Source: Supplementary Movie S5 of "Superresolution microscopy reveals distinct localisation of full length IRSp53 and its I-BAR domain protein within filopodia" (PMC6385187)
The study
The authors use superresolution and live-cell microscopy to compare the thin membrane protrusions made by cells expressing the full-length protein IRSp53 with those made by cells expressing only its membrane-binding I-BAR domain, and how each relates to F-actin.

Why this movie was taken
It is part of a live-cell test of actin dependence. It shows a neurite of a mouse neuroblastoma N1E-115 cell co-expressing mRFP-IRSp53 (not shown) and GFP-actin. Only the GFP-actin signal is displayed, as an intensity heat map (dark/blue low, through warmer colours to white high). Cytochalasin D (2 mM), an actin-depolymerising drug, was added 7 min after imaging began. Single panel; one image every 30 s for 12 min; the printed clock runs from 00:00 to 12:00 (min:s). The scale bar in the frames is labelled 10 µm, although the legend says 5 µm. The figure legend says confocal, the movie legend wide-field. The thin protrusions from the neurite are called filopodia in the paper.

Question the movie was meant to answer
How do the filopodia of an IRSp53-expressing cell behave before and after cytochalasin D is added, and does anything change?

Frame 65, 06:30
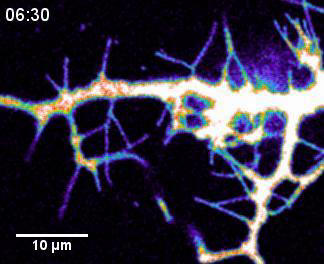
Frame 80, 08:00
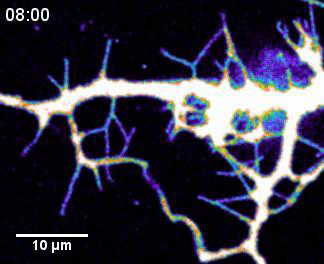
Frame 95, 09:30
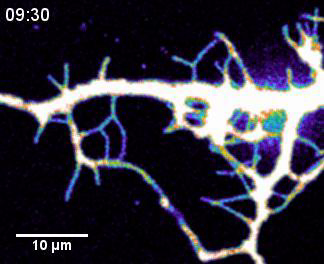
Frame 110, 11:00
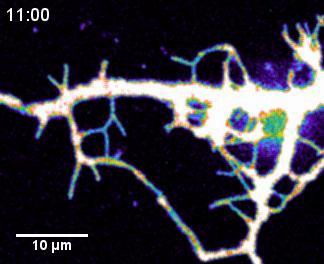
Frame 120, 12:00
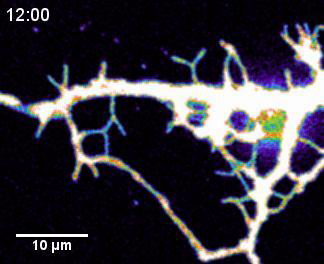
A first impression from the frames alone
Retracting filopodia seem to leave faint actin remnants fixed at their old tip positions. Seen: as the left arm of the Y shortens, a faint spot stays where the tip lay at 08:00, with an actin-poor stretch between it and the new bright end. It is visible intermittently to 12:00. The lower-branch Y also has a dim distal end beyond its bright bundle at about 08:30-10:00. Known: retracting protrusions can leave adhesions or thin membrane tethers, and I-BAR proteins can support tubes with little actin. Inference: the actin bundle may withdraw inside a membrane tube whose tip stays anchored, so actin length would underestimate protrusion length. This bears on whether IRSp53 membrane tubes need actin to persist. The spot is near the noise level and could be debris left by the cell.

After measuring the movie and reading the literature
Leftover speck was there before the arm retracted
The faint actin spot that seems to be left behind by one shrinking filopodium after cytochalasin D is real, but its main part was already there as a fixed side nub before the drug, and none of 12 other vacated filopodium sites kept a comparable spot.

A shrinking filopodium could slide its actin core back inside a membrane sleeve whose tip stays glued to the dish. The first reader saw a faint spot beyond the shortened left arm of the Y-shaped filopodium and suggested this. The test it needs, a membrane or IRSp53 channel, is not in the movie. What can be tested is whether the spot is new and whether other filopodia leave one.

The spot is real. The movie has 25 distinct images, each repeated, and drifts a few pixels. After registration, a two-lobed remnant is visible in 7 of 7 images from 09:00 to 12:00, peaking at 85 and 108 while none of 55 background boxes exceeds 15.

The upper spot is not new. A side nub at its position shows in 13 of 15 images before 07:30, above every control band along the same arm, and is a fully separate peak in 8 of the 15. It is missing or merged with the arm at 04:30 and 05:00 and marginal at 06:00. It was not the arm's tip, which lay about 7 px away, swung down at 07:30 while the nub stayed, and left an empty site. At 08:00 the arm had shortened as far as the nub, so the nub looked like its tip. At 08:30 the arm kinked toward it; by 09:00 they were apart.

Nor does it repeat. Of 12 other vacated sites, 0 keep a comparable spot (5.8-19.5). The dim end of the lower Y moves with its filopodium. Movie S6 shows no such retraction and cannot test the idea.

Some measurements go the other way. The lower lobe lay under the bright arm earlier, so it may be new, and it brightens after separation. The gap is somewhat brighter than the space beyond four other free ends (29-30 against 6-21), though equally so off the linking line and between two bright objects.

The best explanation is one pre-existing fixed nub that the arm reached and left. A torn adherent branch (stalk, kink) and debris (similar specks nearby) both remain open, as does any actin-free tube.

The source paper reports only shortening; Fig. 5A appears to exclude this arm. Adherent material left by retracting filopodia is known, closest in macrophages, including latrunculin retraction (also 24, 31). Nothing new is established.

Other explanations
1. Debris on the glass that the arm touched (about 0.4, a form of the best explanation). FOR: several isolated fixed specks of similar brightness lie in the field. AGAINST: a stalk joins spot and arm at 07:30 and the arm kinks at 08:30.
2. Adherent side branch torn off (about 0.5, the other form). FOR: stalk, kink, two lobes. AGAINST: no marker for adhesion or membrane; the lower lobe brightens after separation (37 to about 80-90), which torn inert stalk would not obviously do (focus, blinking compression or movement into focus could).
3. First reader's idea, actin bundle withdrawing inside a membrane tube with an anchored tip (about 0.05). FOR: gap level 29-30 past this end against 6-21 past four others; lower lobe may be new. AGAINST: the gap lies between two bright objects and the level is the same or higher (31-35) on a line off the link; the true tip swung free at 07:30; 12 of 12 other vacated sites lack a spot. GFP-actin cannot exclude actin-free tubes.
4. Noise, compression or repeated frames (under 0.02): 7 of 7 distinct late images show it, at 6-7 times the highest background box.
5. Drift or focus artefact (under 0.03): the spot is stationary relative to an independent speck.

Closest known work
PMC6750930 (opened in passages), nearest: macrophage filopodia and lamellipodia leave substrate-stuck plasma-membrane particles with adhesion and cytoskeletal proteins, also during latrunculin A retraction. Same: adherent material left during drug-driven retraction. Different: about 30-nm particles seen by SEM in macrophages; here one GFP-actin spot whose main part existed beforehand.
PMC11257967 (review, opened in passages): vesicles from MIM/IRSp53 filopodia, scission by pulling, and a zone with fewer actin filaments at the tip of protrusions made by the I-BAR domain alone. Different: no cytochalasin time-lapse in the passages read.
PMC11081009 (opened in passages): retraction fibres are left from retracted protrusions, including filopodia. Different: a letter on migrasomes.
PMC9786993 (search opening only; not opened): retraction fibres and migrasomes.
PMC6385187 (source): no remnant in the passages read.
Left as new: nothing that this movie establishes.

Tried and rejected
An axis kymograph hid the spot under the arm before 08:00. A fixed-coordinate peak search latched onto the arm. The centroid in a check used a window that pulls it to the chosen centre, so I no longer rely on it and use unweighted peaks with a control band. The first vacated-area survey mixed in edge glow and debris; hand-placed sites replaced it, and faint peaks of about 45 at the crowded upper right were not pursued. I had put the gap signal down to blur; the comparison with four other ends does not fully support that, so it is now listed against me. Noise and drift were rejected as causes.

